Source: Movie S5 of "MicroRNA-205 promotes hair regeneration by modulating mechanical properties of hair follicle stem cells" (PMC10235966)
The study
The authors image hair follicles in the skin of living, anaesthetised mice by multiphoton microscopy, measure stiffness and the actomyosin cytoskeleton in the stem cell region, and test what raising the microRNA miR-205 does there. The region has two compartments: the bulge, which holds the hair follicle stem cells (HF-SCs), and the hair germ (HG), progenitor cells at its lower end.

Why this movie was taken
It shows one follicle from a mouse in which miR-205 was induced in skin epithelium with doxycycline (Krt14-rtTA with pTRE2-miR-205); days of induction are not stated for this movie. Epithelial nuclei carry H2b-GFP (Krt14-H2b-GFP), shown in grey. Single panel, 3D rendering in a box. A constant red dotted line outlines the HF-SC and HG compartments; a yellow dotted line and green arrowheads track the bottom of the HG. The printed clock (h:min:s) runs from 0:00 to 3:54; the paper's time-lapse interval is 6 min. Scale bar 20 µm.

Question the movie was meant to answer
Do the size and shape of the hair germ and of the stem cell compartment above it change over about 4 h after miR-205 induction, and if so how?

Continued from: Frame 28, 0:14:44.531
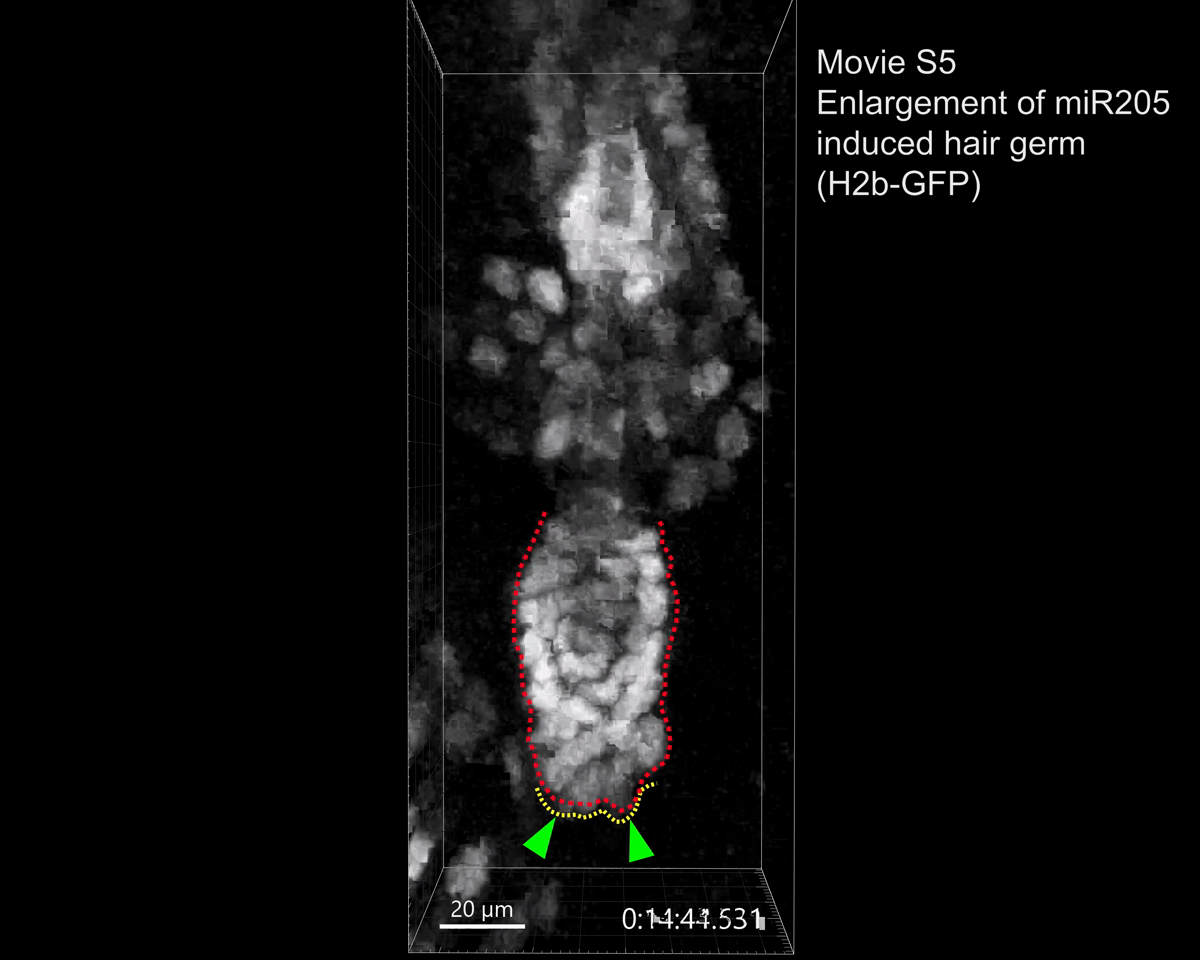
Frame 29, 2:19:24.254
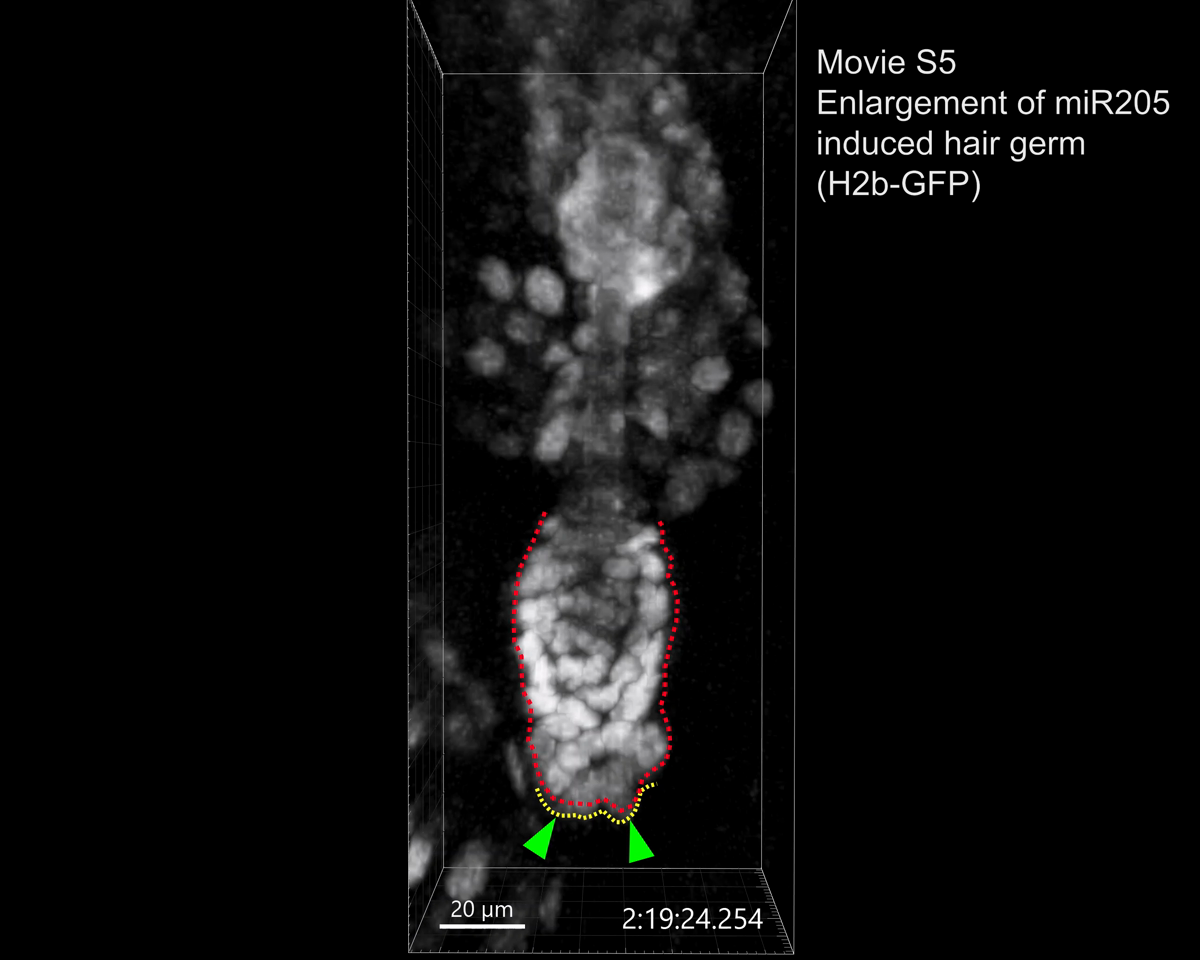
The lower follicle is still creeping outward: the base of the hair germ lies about 3 µm below its starting position, roughly 0.2–0.3 µm further than at 2:09. That is a small step, but it is what the steady rate of about 1.3 µm per hour predicts, and nuclei at the bulge–germ border have moved with it, to about 1.6 µm. So extension has probably continued rather than stopped.

The bulge stem cells again appear as crisp, elongated nuclei, and the column along the hair canal is back. Their return supports reading the 0:14 frame as a decoding fault, with no rearrangement in the bulge or above it. The upper bulge and presumed sebaceous nuclei keep their places, so the follicle is not sliding as a whole; the stretch lies between the middle of the bulge and the tip of the germ. Nuclei outside the follicle below the germ have moved about 2 µm in the same direction, so pull or drift of the deep tissue is a real alternative. I see no division figure, although the dim, crowded germ could hide one; shape change, slippage and slow growth all remain possible.

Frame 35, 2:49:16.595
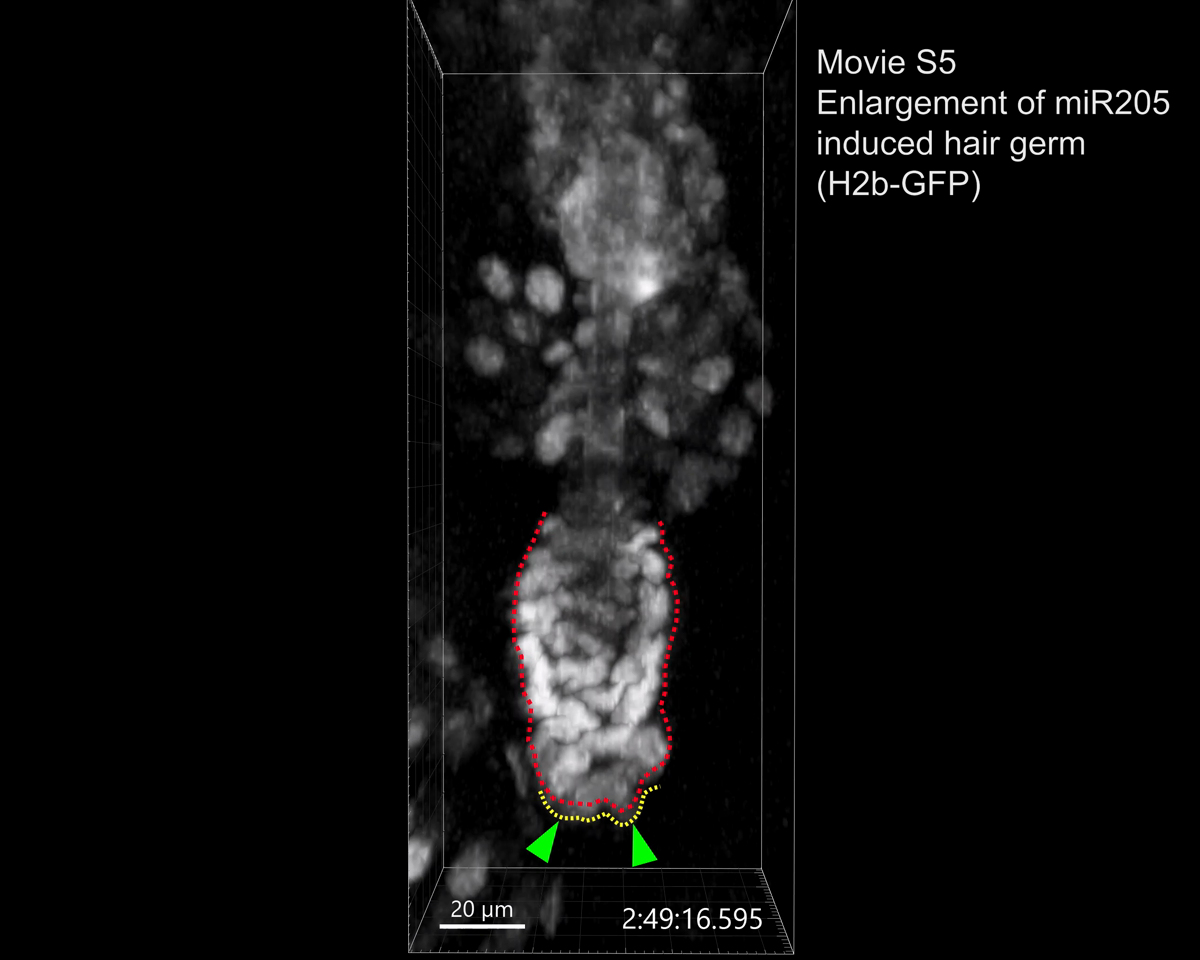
The lower follicle has extended further and has now levelled off: the base of the hair germ lies about 3.6 µm below its starting position, having reached that distance by about 2:40. The tracked edge also swings back sideways by about 0.7 µm, so a small tilt may contribute. Nuclei at the bulge–germ border have advanced to about 2.3 µm, while the upper bulge has still not moved along the axis. Well over half of the displacement at the base is therefore stretch in the lower bulge, and the germ itself is longer by only about 1.3 µm. The middle of the sleeve is also 1–2 µm wider than at the start, partly because wider tissue has moved down into it. The stem cell compartment is deforming along with the germ, although its cells keep their neighbours.

The dark cleft below the border nuclei is deeper and has moved down with them, so progenitors may be parting there, though imaging depth could exaggerate it. Nuclei outside the follicle below the germ have begun to move back while the germ has not, which weakens deep drift as the whole explanation. I see no division figure; slippage, shape change or slow growth could each contribute.

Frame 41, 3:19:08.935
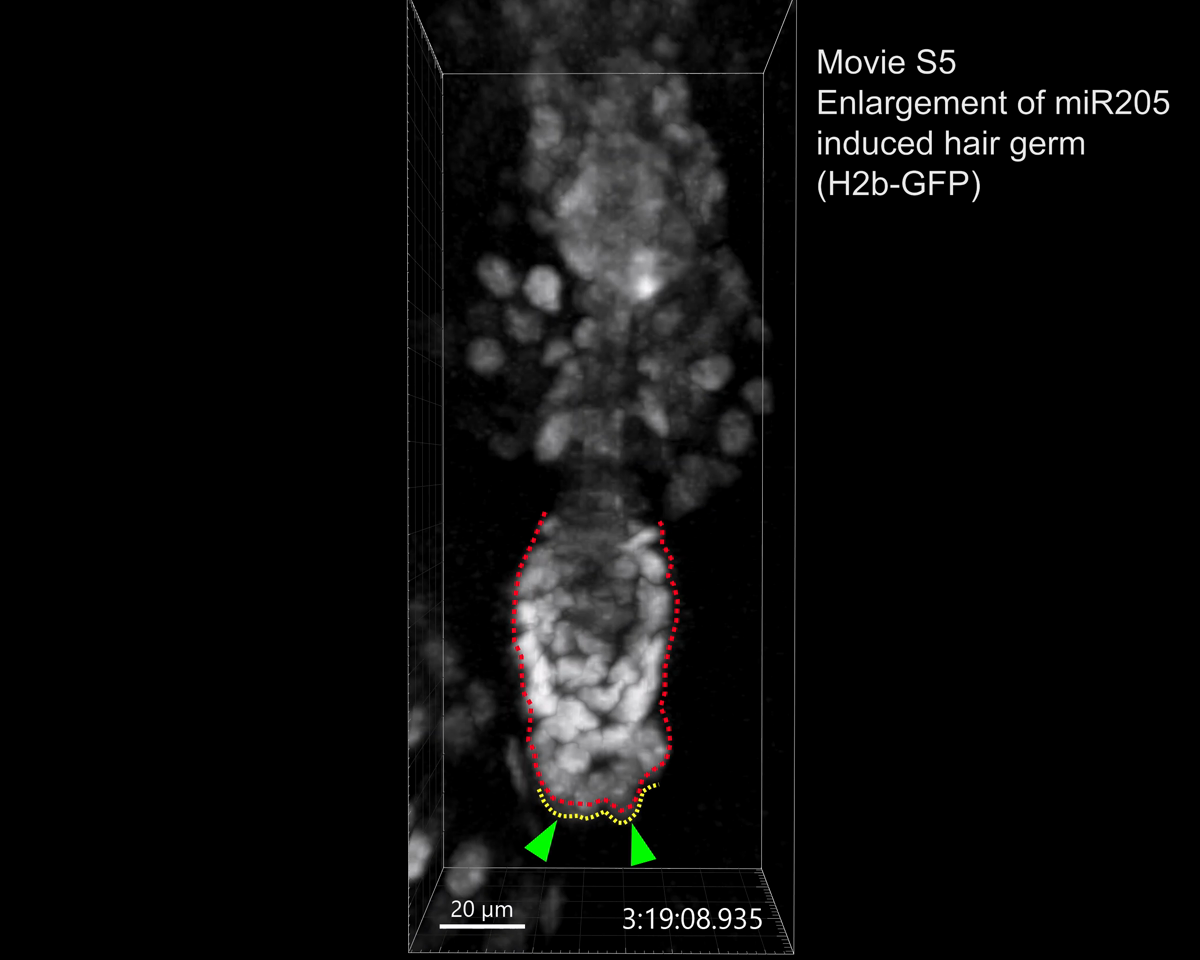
The lower follicle has stopped extending and has eased back slightly: the base of the hair germ lies about 3.3 µm below its starting position, some 0.3 µm closer to the bulge than half an hour ago, with a small sideways return. The border between bulge and germ has hardly moved and stays about 2.2 µm below its starting position. Most of the stretch therefore persists, as expected if cells have settled into a longer arrangement, although a slow elastic recovery could look the same at first.

The dark cleft between the border nuclei and the germ cap stays visible throughout this interval and keeps its place. Progenitors may have parted there, or a fold or an unlabelled cell may lie in it. Bulge stem cells keep their elongated nuclei, their neighbours and the slightly wider mid-sleeve. Cells around the upper canal and in the bulge core are dimming while the outer bulge stays bright, which could be a change in imaging depth or in the inner cells. I see no division figure; cell shape change or slippage remains likely, with slow growth not excluded.

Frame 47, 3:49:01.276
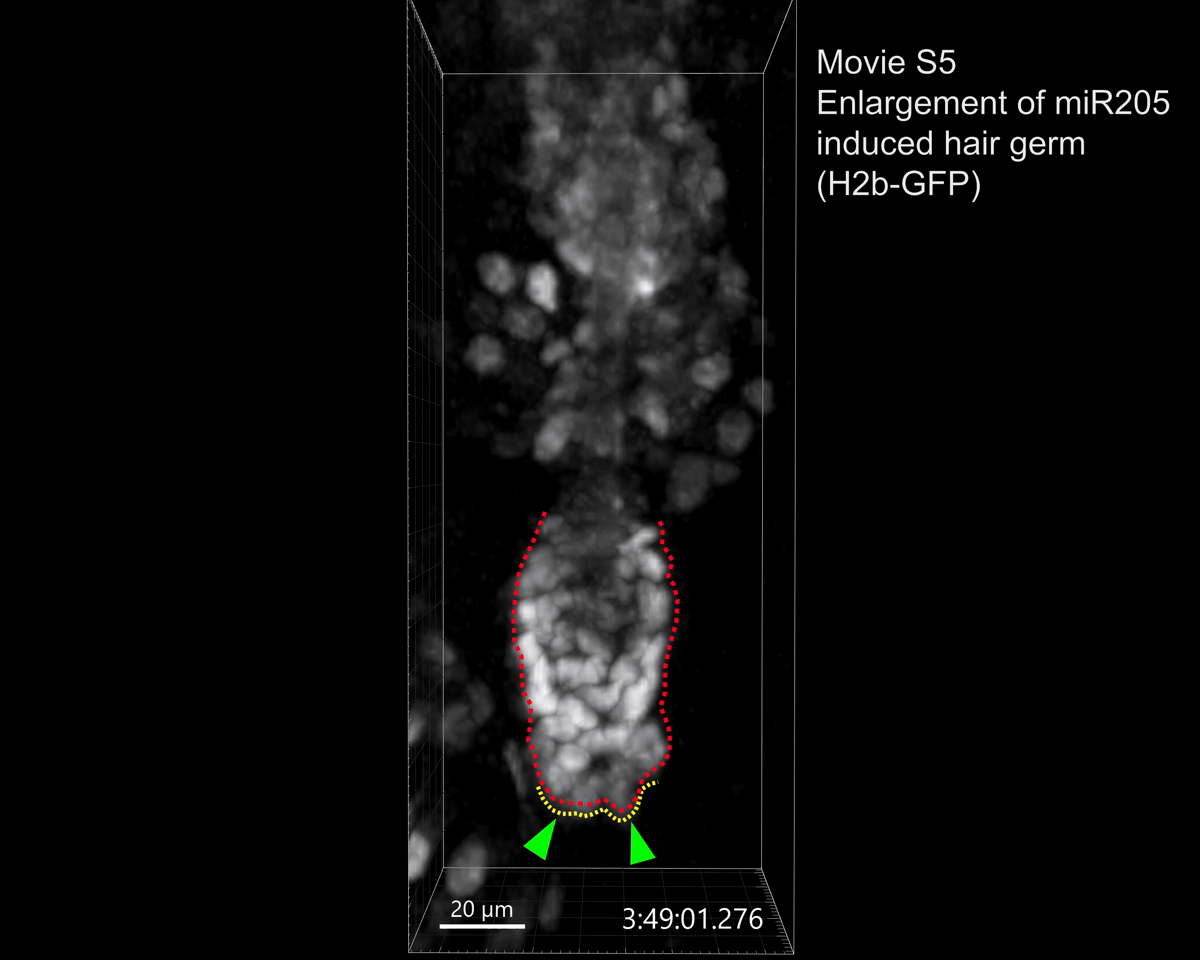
The hair germ continues a slow, partial retreat toward the bulge. Its base lies about 2.6–3 µm below its starting position, roughly 0.6–1 µm less than an hour ago. The bulge–germ border has come back about 0.4 µm, to 1.9 µm. The presumed sebaceous nuclei have shifted upward by a similar amount over the hour, so part of this retreat is probably a common shift of the tissue. The time course is therefore a steady extension to about 2:40, a peak, and then a modest step back. In the paper's own recording of an untreated resting germ (Movie S2), the germ is described as contracting and enlarging in pulses, so a return of this kind need not be a response to miR-205.

Both compartments remain longer than at the start, the bulge by about 2 µm and the germ by about 1 µm, or some 4–5% of each. One presumed sebaceous nucleus has become smaller and teardrop-shaped, probably from a shape change or rotation. I see no division figure. Cell shape change or slippage is probably enough for so small a change. One follicle without a matched uninduced partner cannot tie it to miR-205 or softening.

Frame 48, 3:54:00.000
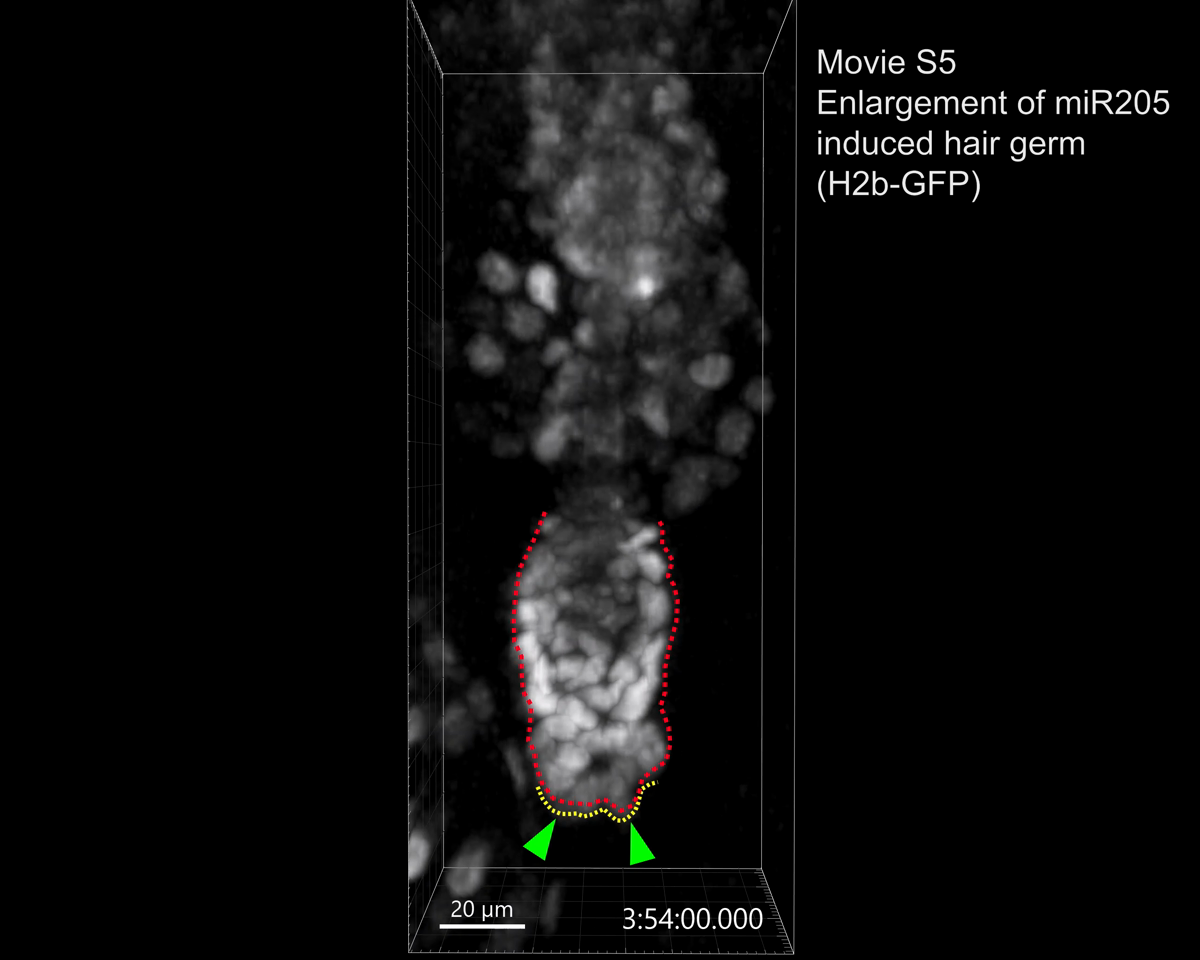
The lower follicle ends the movie modestly stretched: in these last five minutes the base of the hair germ stays about 3 µm below its starting position and the bulge stem cells keep the same nuclei and neighbours. The presumed sebaceous nuclei hold their places apart from a slight upward drift. The canal region above has dimmed through the second half of the movie, which need not be a cell event.

Over nearly four hours the base moved out steadily at about 1.3 µm per hour, peaked near 3.6 µm at about 2:40, then came back by up to 1 µm. The upper bulge hardly moved along the axis, the bulge–germ border ended about 1.9 µm lower, and the germ's own length grew by only about 1 µm. The stem cell compartment therefore stretched in its lower half as well. The traced line keeps one fixed shape throughout, so it says nothing about whether the notch changed, but the nuclear edge itself confirms the displacement. I saw no division figure, so shape change, slippage or growth without division could explain it. Softening by miR-205 would fit, but needs stiffness data and matched uninduced follicles to support it.

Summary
The resting follicle's lower end pairs a bulge of quiescent stem cells with a hair germ of progenitors. In other work the germ is activated before the bulge when hair growth restarts (PMC7027765), and actomyosin tension could resist such shape change. Here miR-205 was induced before filming, and H2b-GFP reports nuclei, not tension. The germ's base crept outward at about 1.3 µm per hour: about 0.65 µm at 0:34, 1.3 µm at 1:04, 2 µm at 1:34 and 2.8 µm at 2:04. It peaked near 3.6 µm at about 2:40, then came back to about 3 µm by 3:54. The movement was graded. Upper bulge nuclei stayed put along the axis, those at the bulge–germ border moved by up to 2.3 µm and ended 1.9 µm lower, and recognisable neighbours stayed together. I saw no division figure. Cell shape change, slippage or slow growth could each produce the stretch. The frame stamped 0:14 belongs near 2:14, is a decoding fault and was not used.

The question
The movie answers partly. The combined compartments lengthen by about 3 µm, or 4%, with a peak near 5%: compare 0:00 with 2:49 and 3:54. The stem cell compartment is not unchanged. Its lower half stretches by about 2 µm and its middle is 1–2 µm wider at 2:49, while the germ itself gains only about 1–1.5 µm, or some 5%, without clear widening. The displacement is well supported, because the nuclear edge and nuclear texture move as well as the authors' line. Its cause is less certain: the lower follicle also shifts sideways by over 1 µm, and nuclei outside it below the germ move up to 2 µm outward and partly back, so tilt or deep tissue movement may contribute. In the paper's untreated follicles, a resting germ's base retreats by about 2.3 µm over nearly 4 h (Movie S1) and an early growing germ's base advances by 4–5 µm (Movie S4). This follicle therefore moves in the growing direction, but less. One projected follicle cannot establish volume change, cause or softening.

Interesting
First, the stretch includes the lower bulge: border nuclei shift with the germ while upper bulge nuclei do not. Softer stem cells may be yielding together with the germ, or the deep tissue may be pulling on both (stretch fairly sure, cause unknown). Tracking nuclei in 3D with dermal landmarks, a membrane marker and uninduced controls would separate these.

Second, the extension peaks and partly reverses between 2:49 and 3:49. The paper describes pulsatile contraction and enlargement in an untreated resting germ (Movie S2), so this could be one pulse rather than lasting growth; part is a common tissue shift (low to moderate confidence). Longer recordings of induced and uninduced follicles would test this.

Third, a dark cleft between the border nuclei and the germ cap is already faintly present at 0:00, deepens gradually and moves down with the germ. Progenitors may be parting there, or a fold or unlabelled cell may lie there (cleft sure, meaning uncertain). Membrane and dermal papilla labels in single optical sections would show which.

Fourth, cells around the upper canal and in the bulge core dim by about a third by 3:54, mostly after 1:30, while the outer bulge stays bright. Inner cells may be changing, or depth or bleaching may differ (fading sure, cause unknown). A second nuclear label and depth-matched controls would distinguish these.

